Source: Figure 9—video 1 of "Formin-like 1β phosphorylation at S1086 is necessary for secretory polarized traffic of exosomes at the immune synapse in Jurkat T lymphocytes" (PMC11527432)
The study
The authors ask how the actin regulator FMNL1β, and its phosphorylation, affect the positions of the centrosome and multivesicular bodies (MVB) and exosome secretion when Jurkat T cells contact antigen-presenting Raji B cells. MVB hold small internal vesicles that are released as exosomes when an MVB fuses with the plasma membrane.

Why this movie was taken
It accompanies the exosome secretion assay and shows the reporter in living cells. The Jurkat cells are the C3 control clone (scrambled shRNA) expressing GFP-CD63 (green), which labels MVB and exosomes and can also be at the cell surface. Raji cells, attached to the slide, are loaded with the dye CMAC (blue) and pulsed with the superantigen SEE so that Jurkat cells form synapses with them. Single panel, merged channels, widefield time-lapse fluorescence; the printed clock runs from 0 to 43 min. Playback 7 fps; no scale bar seen in the frames supplied.

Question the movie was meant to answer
Where is GFP-CD63 in the Jurkat cells, and does its distribution change over time in relation to contacts with Raji cells?

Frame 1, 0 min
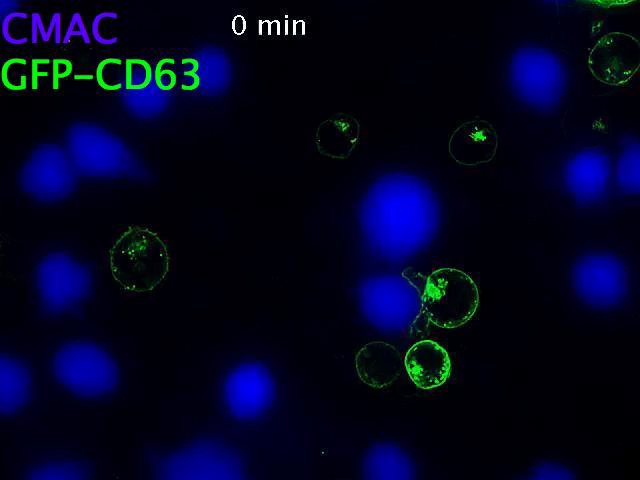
Jurkat T cells are meeting Raji B cells whose superantigen SEE, held on MHC class II, can engage their T-cell receptors and trigger an immune synapse. In such synapses, other work shows that cortical actin first spreads the T cell over its partner and then thins at the centre, while the centrosome moves up to the contact. MVB, carried along microtubules, follow it and can fuse there, releasing exosomes toward the B cell. GFP-CD63 reports MVB as well as CD63 at the plasma membrane, and these control cells with normal FMNL1β should show how that traffic runs.

One Jurkat cell already seems well into this response: it spreads thin, CD63-bearing membrane sheets along a CMAC-loaded Raji cell, and in this section its MVB are packed just behind the contact. Most of the dark area behind them is probably nucleus, so vesicles above and below it cannot be excluded. Since it was polarized before filming, the order of steps cannot be read from it. Jurkat cells without an evident partner are rounder, and several also hold an off-centre MVB cluster, probably around the centrosome beside the unlabelled nucleus. Clustering alone is therefore not a sign of activation; its orientation toward a Raji cell is. Below the conjugate, a strongly expressing cell keeps its vesicles scattered around the periphery.

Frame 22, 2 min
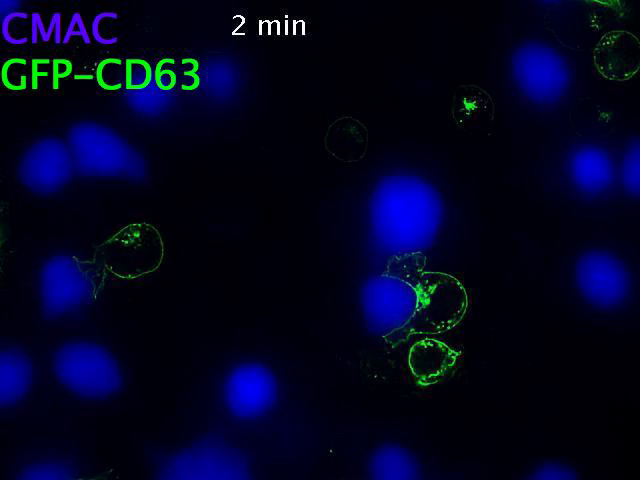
A second Jurkat cell now starts a contact, and this time the order of steps can be followed. Round and unpaired at 0 min, it pushes out a small protrusion after about 1 min. By 2 min this has become ruffled, CD63-bearing sheets touching the nearest Raji cell, and the body is drawn out toward it. Speed and shape suggest Arp2/3-driven actin growth, perhaps triggered by a fine process that had already touched out of focus. Its MVB still lie high in the cell, not at the new contact, so membrane spreading comes before MVB polarization here.

The established conjugate keeps maturing: its sheets widen around the Raji cell, the interface moulds to the partner's curve, and the MVB cluster presses up against it. That fits a centrosome docking at the synapse, though the centrosome is unlabelled and no fusion is resolved. The strongly expressing cell below becomes ruffled, but focus shifts there make its vesicle changes unreliable.

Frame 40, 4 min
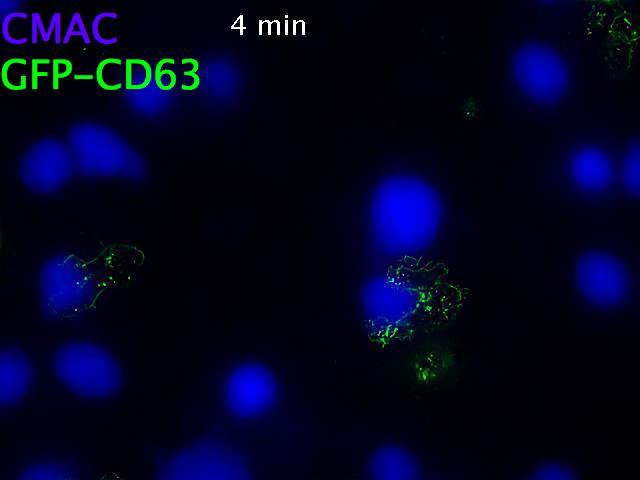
The newer contact advances from touching to spreading: by about 3 min the second Jurkat cell carries its CD63-bearing sheets over the face of its Raji cell, and its body narrows into a broad bridge toward it. CD63 puncta now lie along this bridge and close to the partner, where at 2 min they sat mostly high in the body. This could be the first MVB heading for the synapse, probably along microtubules by dynein, but some may be surface folds or vesicles from another depth.

That caution matters because unpaired cells also fade or lose their outlines together, so the focal plane has moved. The established conjugate's MVB therefore need not have dispersed: its compact cluster stays at the interface until about 3 min, then gives way to scattered puncta and wavy lines as the view reaches ruffled peripheral membrane. Its sheets still embrace the Raji cell on both flanks, so the synapse holds. Secretion cannot be inferred from the dimmer cluster.

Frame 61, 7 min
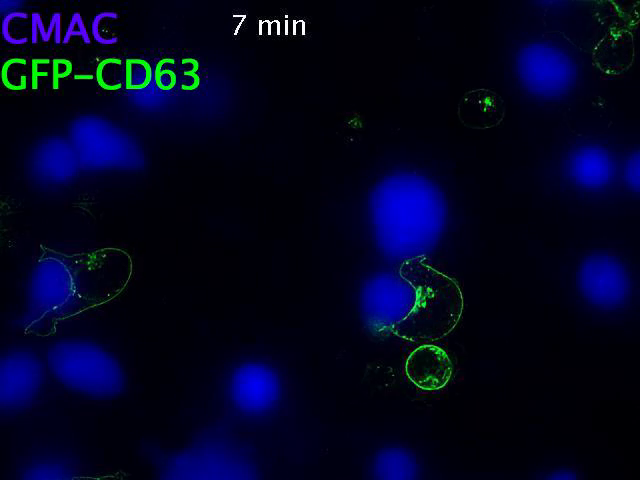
The second Jurkat cell has built a broad synapse, but most of its MVB have not docked there. With focus back near mid-cell from about 5 min, its membrane cups the Raji cell, and its sheets lengthen along both flanks through 7 min, probably as actin keeps pushing the rim outward. Bright CD63 puncta line the interface at 5–6 min and are fewer by 7 min. These may be early-arriving MVB or membrane folds, and their fading does not establish fusion. The main MVB cluster stays against the upper flank, a short way behind the contact. This weakens the idea that the scattered puncta at 4 min marked bulk MVB transport, and suggests that full polarization lags spreading by several minutes.

The established conjugate regains its compact MVB cluster directly behind the concave interface, so the apparent dispersal was indeed a focus effect. The strongly expressing neighbour, smooth and round, keeps peripheral vesicles and a bright surface: abundant CD63 alone does not polarize MVB.

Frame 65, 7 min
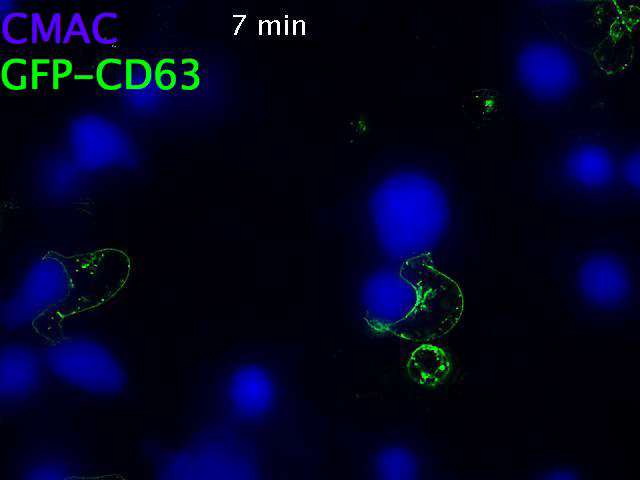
The second Jurkat cell is remodelling the edges of its synapse while its MVB remain undocked. Its lower sheet, which followed the Raji flank, becomes a broader lobe swung toward the neighbouring Raji cell below, and its upper sheet shortens. The contact face between them stays moulded to the partner. In under a minute, such a change suggests actin-driven protrusion at one rim and retraction at the other, perhaps with the lobe probing a second Raji cell, though contact is not clear. A few CD63 puncta appear in and near the lobe, either vesicles or folded membrane, but the main MVB group stays on the upper flank, slightly looser.

The established conjugate keeps its MVB behind the interface, and its lower sheet reaches further around the Raji cell. Its cluster looks more broken up, but the unpaired cell's outline fades and the strongly expressing cell loses its even rim at the same time, so a focus shift probably accounts for much of this; neither dispersal nor secretion can be concluded.

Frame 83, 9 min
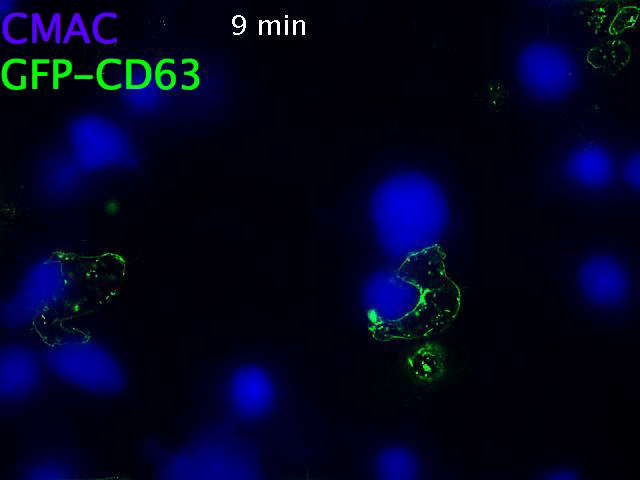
Both synapsed Jurkat cells keep extending their rims, now toward second Raji cells, while their MVB stay largely where they were. The established conjugate's upper sheet lengthens and broadens by 8 min until it abuts the large Raji cell above, and the second Jurkat cell's lower lobe stretches along the edge of the Raji cell below it. Actin probably drives this, and SEE on the new partners could favour it, but touching does not show that new synapses are forming.

In the established conjugate, MVB remain at the centre of the first interface, so the new contact has not drawn them away. CD63 also builds up at the tip of its lower sheet by 8–9 min, but the strongly expressing cell has been losing its rim since 7 min, so part of this may be a deeper section. Folded membrane or ruffles would explain it more simply than MVB delivery, and exosomes cannot be distinguished there. The second cell's MVB stay on its upper flank through 8 min, and its scattered puncta at 9 min come with that same focus change, so redistribution remains unproven.

By 9 min a smooth, round CD63-bearing body also comes into view, nearly a cell diameter from the second cell and attached to no cell that can be seen. It is about a quarter of a cell wide, far too large for an exosome, and may be a free cell fragment.

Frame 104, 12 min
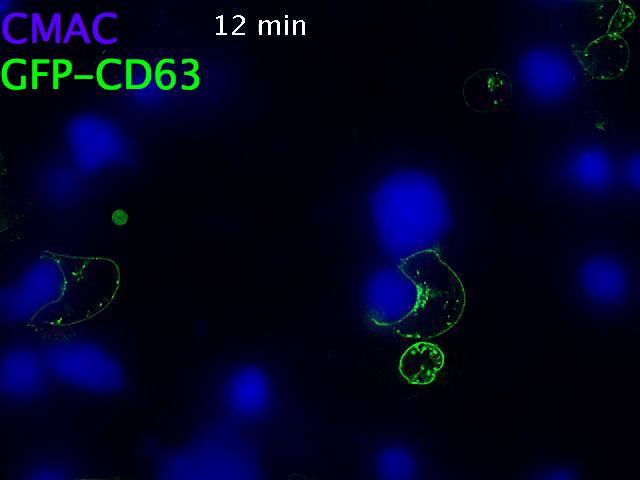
The second Jurkat cell now has a smooth, cup-shaped synapse, and its MVB are probably edging toward it without having docked. A loose string of CD63 puncta runs from the upper flank toward the contact, closer than the cluster seen at 7–8 min, and a few puncta lie on the interface itself. Dynein pulling along microtubules could produce this slow approach, but a different optical section could also shift the apparent distance. The scattered puncta at 9 min therefore need not mean dispersal.

Its lobe along the lower Raji cell is lost from view around 11 min. Retraction is possible, but the unpaired cells and the strongly expressing cell regain clean rims by 12 min, so the plane has moved toward mid-cell and the lobe may persist below it.

In the established conjugate, MVB still line the centre of the first interface after 12 min, indicating stable polarization. The CD63 build-up at its lower sheet tip fades with the same focus change, which favours locally folded membrane, though neither vesicles nor exosomes are excluded.

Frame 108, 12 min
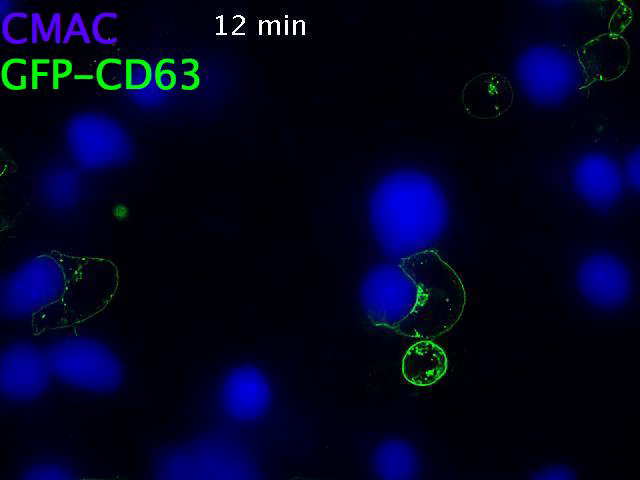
The synapsed Jurkat cells hold their contacts while membrane is remodelled around them. In the established conjugate, MVB sit in a tight cluster against the centre of the interface, with fewer puncta in the cytoplasm behind. That could be final gathering around a docked centrosome, but the strongly expressing cell's rim also widens slightly, so a section still rising toward mid-cell may explain it.

The second Jurkat cell again shows a broad, blunt lobe beneath its Raji partner, and its upper sheet bends over the Raji shoulder. The lobe's return within one step favours persistence out of plane at 11 min, though rapid regrowth is possible. Its main MVB group has come a little nearer, to about a quarter of a cell diameter behind the contact, whereas at 7 and 11 min it lay about two fifths of a diameter away. The slow approach therefore seems to continue, as expected if microtubule motors are drawing the vesicles and centrosome toward the synapse.

A third Jurkat cell, one of the touching pair, now has a wavy, CD63-bearing edge and a pointed fin alongside a Raji cell. This may be early contact, with spreading again ahead of any MVB clustering.

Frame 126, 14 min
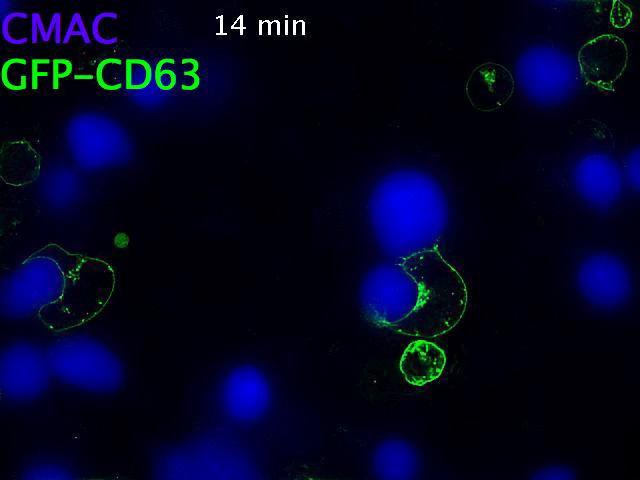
The second Jurkat cell now brings its MVB up to its synapse. The main group, about a quarter of a cell diameter behind the contact at 12 min, lies against it by 13 min, within about a tenth of a diameter, and some puncta line the contact itself. By 14 min it is slightly farther back but still close. The strongly expressing cell stays a full round outline throughout, so the section remains near mid-cell and real movement is likely, probably dynein pulling along microtubules with the unlabelled centrosome. A smaller group sits near the lower lobe. The cell touched its partner by 2 min, so MVB arrival lags membrane contact by about ten minutes. Its upper sheet meanwhile extends over the Raji shoulder as a thin arch, and its lower lobe becomes rounded and tucks beneath the partner, probably by actin remodelling.

The established synapse keeps its MVB polarized. Its cluster thins to a line of puncta near 13 min and is dense again at the same site by 14 min. CD63 signal rises in both synapsed cells at that step, so brightness or slight focus change explains this better than release and refilling.

The third Jurkat cell gathers puncta on its Raji-facing side near 13 min, but by 14 min it has rounded and its fin is nearly gone. Its contact may have loosened or left the section.

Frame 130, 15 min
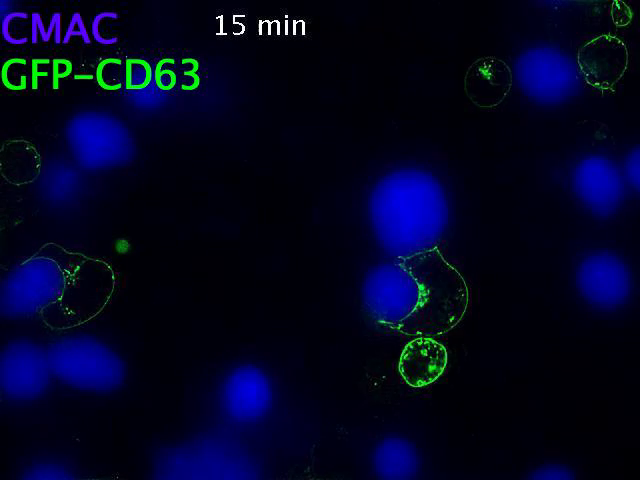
Both synapses hold, and MVB in the established conjugate stay polarized: their dense cluster keeps its place against the centre of the interface at 15 min, which suggests stable anchoring there, probably around a docked centrosome. A few puncta near the rear membrane also persist, so a minor CD63 pool has not joined the cluster. The short spike toward the upper Raji cell shrinks to a blunt corner, perhaps because actin there is retracting. At the lower sheet's tip, diffuse CD63 gives way to a sharp edge with puncta, but the strongly expressing cell becomes smoother and wider in the same step, so a focus change probably explains this better than loss or release of vesicles.

In the second Jurkat cell, the main MVB group stays compact and close behind the upper half of the contact, roughly a sixth of a cell diameter away, while a smaller group remains near the lower lobe. Its MVB are therefore now polarized toward the partner, though not yet gathered at a single central point.

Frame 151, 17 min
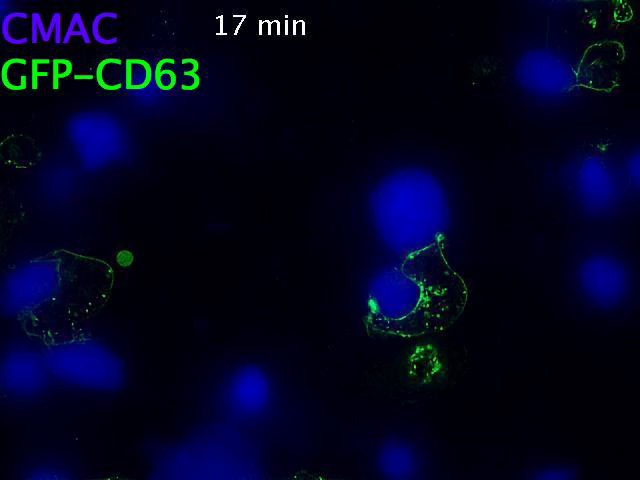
Both synapses hold, and through 16 min both keep MVB polarized. The established conjugate's stay against the centre of its interface. The second cell's main group stays within about a sixth of a cell diameter of its contact and by 16 min lies as a short column along it, the closest to docking yet seen there.

At 17 min that column is missing and puncta are scattered through both bodies, but this need not be dispersal: at the same step unpaired cells almost vanish and the strongly expressing cell shrinks to a small, rimless patch, so a different depth is in view. In the established cell the puncta occupy a region that was dark at mid-cell, probably where the section clears the nucleus, so a sizeable MVB pool may lie outside the docked cluster. Where round cells taper away, the synapsed cells stay broad, as expected if actin has flattened and spread them. The established cell's lower sheet wraps far around its partner, with CD63 dense at the tip, and the second cell's ruffled lobe reappears.

The third Jurkat cell's pointed edge returns, touching its Raji cell, so its contact may have persisted out of view. A faint fourth Jurkat cell now shows a CD63 cluster beside its own Raji cell; at 15 min it lay about twice as far away, although the focus change could contribute. The round CD63-bearing body has drifted about a cell diameter since 9 min and now lies beside the second cell's rear membrane, which favours a free body over a bleb.

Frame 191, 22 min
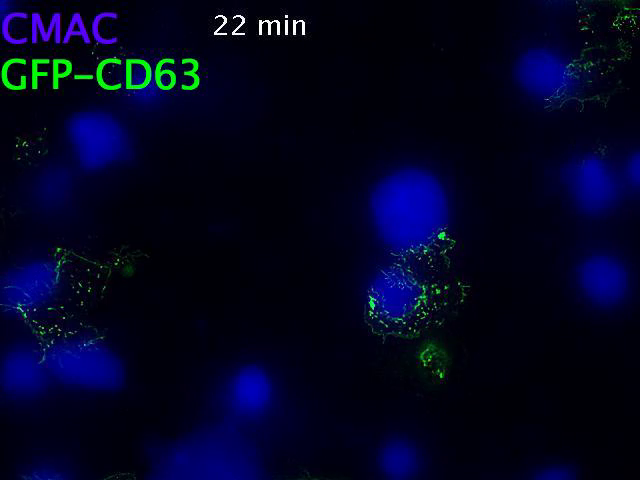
Both synapses hold from 17 to 21 min, but MVB in the established conjugate look less gathered: a line of them still follows the interface, while many puncta stay scattered through the body behind it. The strongly expressing cell partly recovers its round rim by 20–21 min, yet those puncta persist. This weakens a purely focal explanation and leaves real loosening of the cluster possible, though the plane need not match the earlier one. In the second Jurkat cell only a few loose puncta are seen, mostly low in the body. The group that lay along its contact at 16 min has not come back into view, so it may have dispersed or may lie above this section. The third keeps a pointed contact with its Raji cell, so this is probably a lasting attachment. The faint fourth cell keeps its small CD63 cluster against the edge of its Raji cell, which suggests that its MVB have polarized too.

At 22 min fine CD63-bearing processes fringe every spread Jurkat cell and lie over or under the Raji partners. Their simultaneous appearance indicates a jump to another depth, probably an outer or slide-facing surface, rather than sudden outgrowth. They are probably filopodia or retraction fibres; the puncta among them cannot be taken as released exosomes.

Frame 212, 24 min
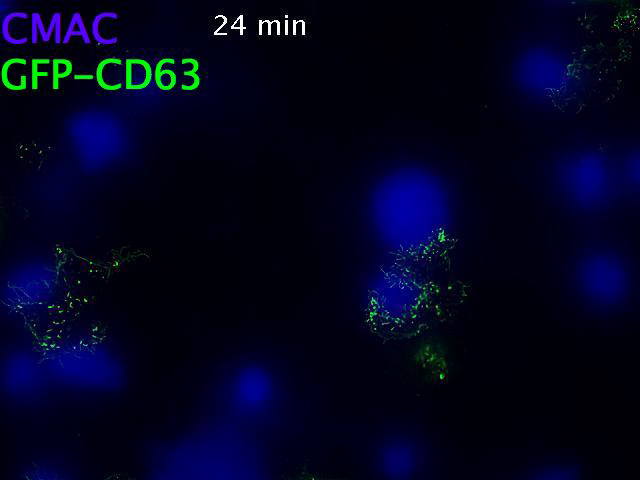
The spread Jurkat cells keep their contacts while their fine edges turn over slowly, and no net MVB polarization is seen. In all three, the CD63-bearing processes hold nearly the same footprint from 22 to 24 min, with only short fibres bending or shifting, most clearly beside the third cell's Raji partner. Such persistence supports filopodia or retraction fibres anchored to the slide or to Raji cells. Unpaired cells and the strongly expressing cell show only small patches at this depth, consistent with synapsed cells having spread more widely.

In the established conjugate, the dense CD63 patch at the tip abutting the upper Raji cell resolves into several puncta by 23 min but stays there. Vesicles spreading apart or membrane unfolding could explain this; secretion is not shown. The second cell's puncta become somewhat more prominent in its lower lobe, near the lower Raji cell, perhaps through local MVB movement. The docked cluster cannot be judged here, since this depth probably misses mid-cell.

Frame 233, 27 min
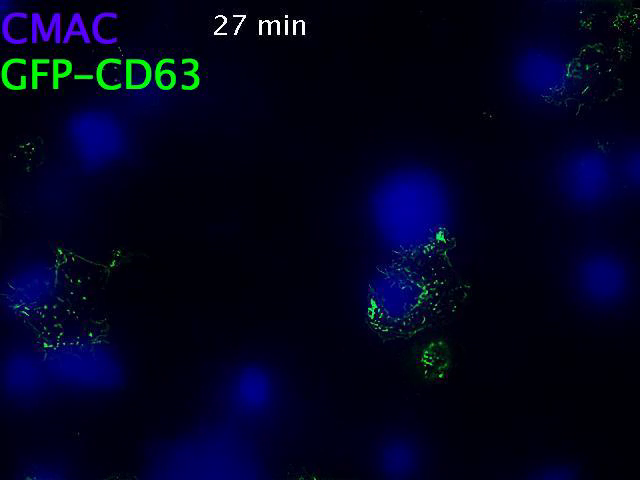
The established synapse comes back into view with its MVB still partly polarized. Between about 25 and 27 min, CD63 puncta form a clearer line along the concave face against the first Raji cell, while the body behind it looks sparser. The strongly expressing neighbour grows from a patch into a round outline over the same interval, so the plane is rising gradually toward mid-cell and could account for this without MVB transport. The line makes lasting loss of the pool suggested at 22 min less likely, though it is looser than the early cluster.

CD63 at the tip touching the upper Raji cell is compact again, so its break-up at 23 min was not lasting release. The lower sheet's tip also brightens, through folded membrane or gathered vesicles.

The second Jurkat cell keeps a taut, inward-curved free edge between two corners, probably actomyosin tension between adhesions. Fibres beyond one corner fade, by retraction or focus. Its MVB remain dispersed rather than docked.

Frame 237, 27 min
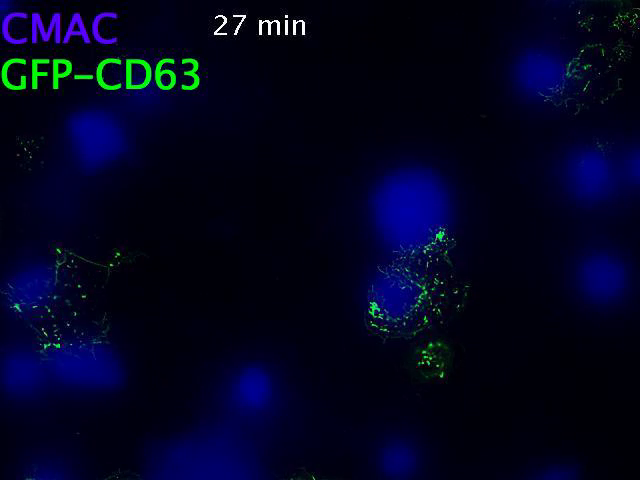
The contacts hold within this same clock minute, while CD63 puncta rearrange inside cells whose edges hardly move. The difference suggests vesicles shuttling on microtubules within an anchored, spread cell, although single MVB cannot be followed across the step. In the established conjugate, the line along the concave interface is more broken and puncta still lie through the body behind it, so the gathering I saw by 27 min has not progressed. CD63 stays dense at both sheet tips, indicating lasting local accumulation, as vesicles or folded membrane.

The second Jurkat cell's puncta are brighter in its lower lobe and beside its Raji partner, and sparser between. This may be local MVB movement, or a slight focus change, since an unpaired cell's puncta also dim; it is not convergence on a synapse centre. Its taut free edge persists, supporting anchored corners. The third cell keeps its fibres against its Raji partner.

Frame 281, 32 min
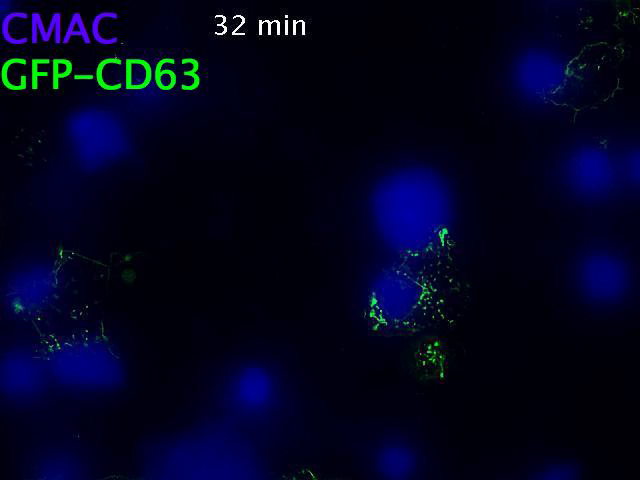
The attached Jurkat cells keep their contacts while their CD63 pattern becomes more peripheral, without MVB converging on a synapse centre in all of them. In the second cell, puncta thin out from the middle of the body after about 30 min and by 32 min lie mainly in the lobe beside the lower Raji cell. The third cell similarly loses interior puncta but keeps its wavy outline and fibres at the Raji cell. MVB may have moved, or the section may now miss them; fading fringes on the established cell favour some focus change.

In the established conjugate, a bright focus at the centre of the concave interface recurs from 28 to 32 min with puncta trailing behind it, suggesting a persistent, partly polarized MVB pool. CD63 also stays dense at both sheet tips.

The faint round CD63-bearing body stays beside the second cell's corner, shifting by up to its own width between steps while keeping its size. Having drifted there from about a cell diameter away, it is probably a detached fragment now caught on or near the cell's processes, rather than a bleb; it is far too large for a single exosome.

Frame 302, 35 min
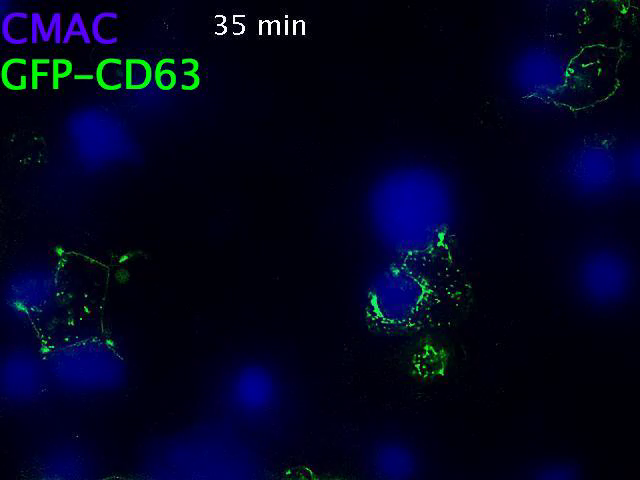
The contacts hold, and the established Jurkat cell still cups its first Raji partner with a partly polarized MVB pool. The dense focus at the centre of the concave interface stays in place from 32 to 34 min, and at 35 min it joins a nearly continuous CD63-bearing line that follows the contact into the lower sheet. CD63 signal roughly doubles in both spread cells at this step and rims sharpen, while the centre of the interface keeps about a fifth of the cell's signal. Brighter recording or display, together with some focus change, therefore explains the line better than rapid delivery to the membrane. A small CD63 cluster on the Raji cell's upper flank appears near 34 min, before that step, and may be local vesicle gathering or folded membrane.

The second cell's taut, inward-curving edges now link CD63-rich corners, several at Raji cells, supporting tension between adhesions. Puncta lie in its interior again by 34 min, so the peripheral pattern at 32 min was not lasting MVB redistribution, and they do not gather at a contact. In the third cell puncta reappear by 35 min, including a bright one directly behind its Raji-facing edge, which may be a small polarized MVB pool. The round body persists without visible dispersal.

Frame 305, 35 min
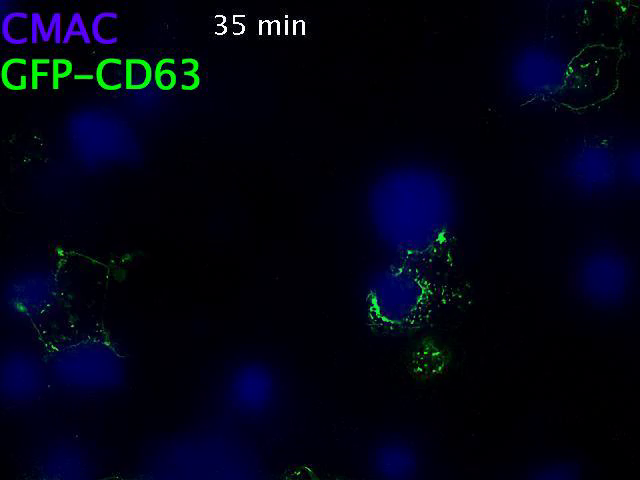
The contacts persist within this clock minute, and the established conjugate keeps its partly polarized MVB pool without adding to it. CD63 at the centre of the concave interface holds about the same fifth of the cell's signal, while puncta crowd just behind it and many more remain through the body. A steady share suggests a pool held near the synapse, perhaps by microtubules around a docked centrosome, rather than fresh gathering. The small cluster on the Raji cell's upper flank opens into a short hook, which favours a moving membrane fold over a compact vesicle group.

The second Jurkat cell's puncta thin out in mid-body and lie mostly in the lobe near the lower Raji cell, as at 32 min. Its edges, the round body and the established cell all lose signal in the same step, largely undoing the rise just before, so brightness or a slight focus change probably explains much of this. Fading of the round body is therefore not evidence of dispersal. The third cell keeps its contact and a few puncta on its Raji-facing side, without clear convergence.

